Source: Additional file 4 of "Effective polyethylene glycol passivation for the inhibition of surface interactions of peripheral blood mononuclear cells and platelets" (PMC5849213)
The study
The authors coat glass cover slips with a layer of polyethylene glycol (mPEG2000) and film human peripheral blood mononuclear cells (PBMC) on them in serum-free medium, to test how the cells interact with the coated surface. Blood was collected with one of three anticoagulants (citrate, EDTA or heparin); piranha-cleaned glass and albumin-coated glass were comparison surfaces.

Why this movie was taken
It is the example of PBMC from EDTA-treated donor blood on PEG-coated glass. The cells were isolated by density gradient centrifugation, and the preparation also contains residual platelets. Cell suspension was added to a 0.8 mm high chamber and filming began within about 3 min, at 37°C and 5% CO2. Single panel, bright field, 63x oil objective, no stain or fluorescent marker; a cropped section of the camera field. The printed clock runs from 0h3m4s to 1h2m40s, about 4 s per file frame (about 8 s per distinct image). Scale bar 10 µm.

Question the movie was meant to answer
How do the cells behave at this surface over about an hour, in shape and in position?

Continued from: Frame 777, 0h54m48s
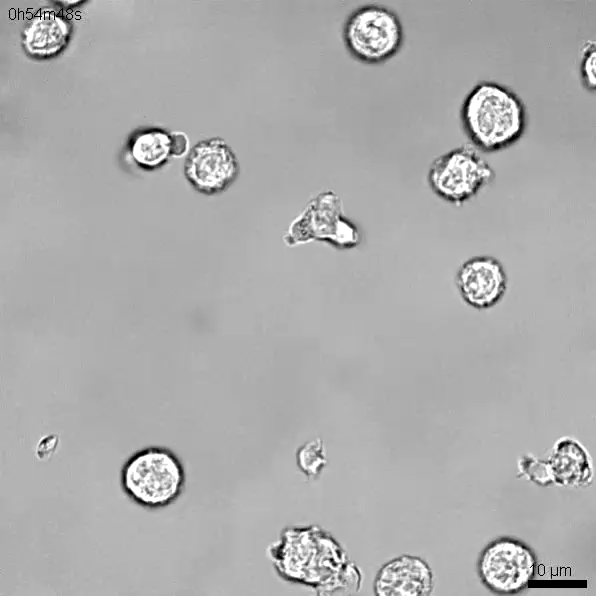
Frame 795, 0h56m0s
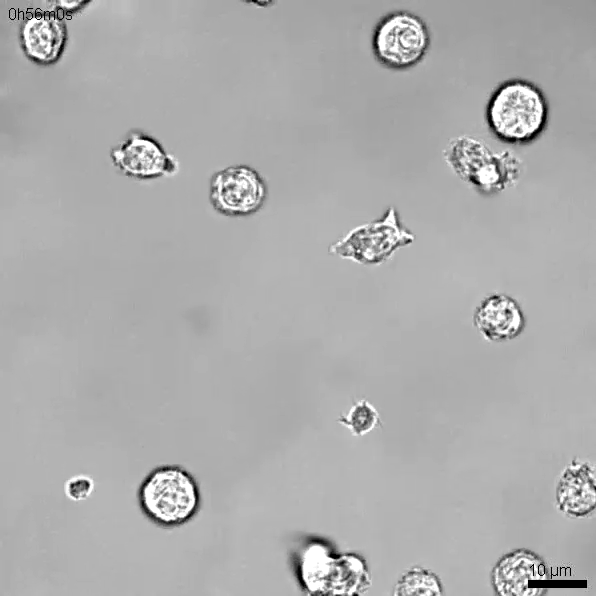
The central cell keeps polarising without settling on one front, and partly off the PEG. Within 16–24 s its three arms gather around a bright, defocused lobe, probably cytoplasm squeezed up out of the focal plane. It then stretches to about 14 µm by 55.6 min and ends as a spindle with a tapered tail opposite two sharp, probably actin-supported points. It moves about 8 µm with the drift, so traction is not shown.

The probable monocyte withdraws its ragged sheets and becomes two-lobed by 55.3 min; one lobe then defocuses, so this ruffling burst also collapses without spreading. The cell beside the largest round one branches a process, tapers and becomes two-lobed, while two others retract a knob and a small tail.

The knobbed cell elongates to about 11 µm with opposing knobs. It shifts 2–3 µm partly against the drift while its neighbour moves 6 µm, so their gap widens and adhesion is unlikely. The former platelet travels about 10 µm and regrows fine processes.

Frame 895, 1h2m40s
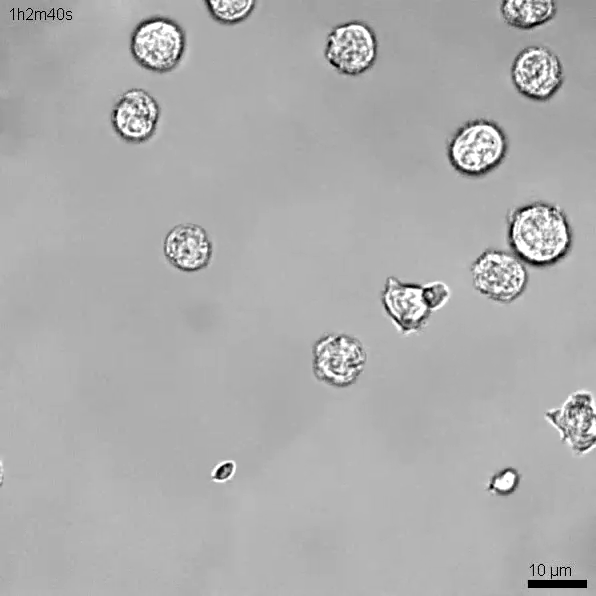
The cells finish the hour as they began, motile in shape but not held by the PEG. All those I can follow throughout move broadly with the drift, about 13–33 µm in under 7 min. The central cell covers least. It grows a necked trailing knob by 57.2 min, fans out briefly at 59.3 min, turns ragged, and ends angular with a knob at a new site. Actin sheets, cortical squeezing and perhaps weak drag could explain its lag, but no spread shape lasts.

The knobbed cell pinches into two lobes by 58.3 min, becomes angular, is two-lobed again at 60.9 min and is a sphere by 61.7 min, so its polarity again reverses without division. The cell beside the largest round one keeps ragged sheets until about 57.6 min, then is round with one knob by 58.1 min. The two stay close, but gaps open between contacts, so adhesion is unproven. Another formerly round leukocyte grows a process and a lobe at about 57 min, rounds by 58.4 min, then extends again from about 61.3 min and ends angular.

The probable monocyte drifts out of view, never stably spread. Both platelets travel on freely. This movie alone cannot separate the effects of PEG, serum-free medium and EDTA collection.

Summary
Leukocytes settle onto the PEG layer from about 3 min. They find too little foothold to spread, yet their cortex keeps working. Actin assembly probably pushes out processes and ruffles, while actomyosin contraction rounds the cells and squeezes out lobes and knobs. Without traction, these shapes collapse within seconds to minutes. Most cells drift in a broadly shared direction, typically at 2–3 µm/min, sometimes pausing or reversing (about 23–25 min). Shape activity passes from cell to cell: the most active one pinches and elongates repeatedly until about 46 min, then rounds by 47.2 min, while formerly round neighbours become lobed or knobbed (50.9 min). The largest cell, probably a monocyte, is conical at 32.5 min, stays round from about 38 to 48 min, ruffles in bursts at 48–55 min, then drifts out of view. Probable platelets grow spikes and tumble. One is joined to the monocyte by fine strands at 33.3–33.7 min, then meets its tail and stays until about 46 min; a second stays close only from about 41.7 to 43.3 min. At 62.7 min most cells are round, and a few are still angular or knobbed.

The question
Over the hour the cells do not spread stably. Most are rounded at any one time, a minority deform reversibly, and nearly all keep changing position. The movie answers the shape part clearly: the frames at 32.5, 42.5, 50.9 and 62.7 min show round cells beside transient cones, lobes and knobs, and the monocyte's flattening at 48.9–50.9 min does not last. On position, the cells are not firmly held: the median net shift is about 13 µm per 5.3 min, and the shared direction favours passive drift, by slow flow or sliding down a slight tilt. Unequal and occasionally backward paths leave room for weak drag or self-propulsion. This movie alone cannot assign the cause, but the study's companion movies help. Cells from EDTA blood shift only about 0.6 µm in the same time on piranha-cleaned glass, where many flatten, and about 1.4 µm on albumin-coated glass, even where they stay round. On PEG, cells from citrate and heparin blood also drift, about 7 and 10 µm, each with its own shared direction. EDTA collection by itself therefore does not remove the hold; the PEG surface is the likely cause, judged from one example movie per condition.

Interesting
1. Polarity without grip. Cells form uropod-like knobs, swivel, pinch and round up again (26–32, 38–46, 52–58 min). The cortex may polarise spontaneously, without adhesion. I am confident of the shape changes, less so of the mechanism. Test: image labelled actin and myosin, with blebbistatin or latrunculin.

2. A flexible platelet–monocyte tether. Fine strands span the 2–3 µm between platelet and monocyte at 33.3–33.7 min, before the monocyte's tail reaches the platelet; what is most likely the same platelet then moves around the margin until about 46 min, and one of its processes appears to reach back across a 3 µm gap at 47.9 min. P-selectin–PSGL-1 bonding is possible, and PSGL-1 gathers in the uropod of T cells (PMC3807586). My confidence is fairly high for the early link, low for the late strand and for the bond's identity. Test: label CD14 and CD41, and block P-selectin.

3. Movement against the drift. Active cells sometimes lag or move a few micrometres against their neighbours (42, 45 and 55–56 min). Free Dictyostelium cells can swim at about 3 µm/min by shape change (PMC3212573), so this is possible in principle. Over 3-min windows, however, deformed and round cells travel at similar speeds (about 2.8 and 2.5 µm/min), and shape does not predict departure from the neighbours' motion. My confidence in self-propulsion is low. Test: add inert beads as flow tracers, seal the chamber, and inhibit actin.

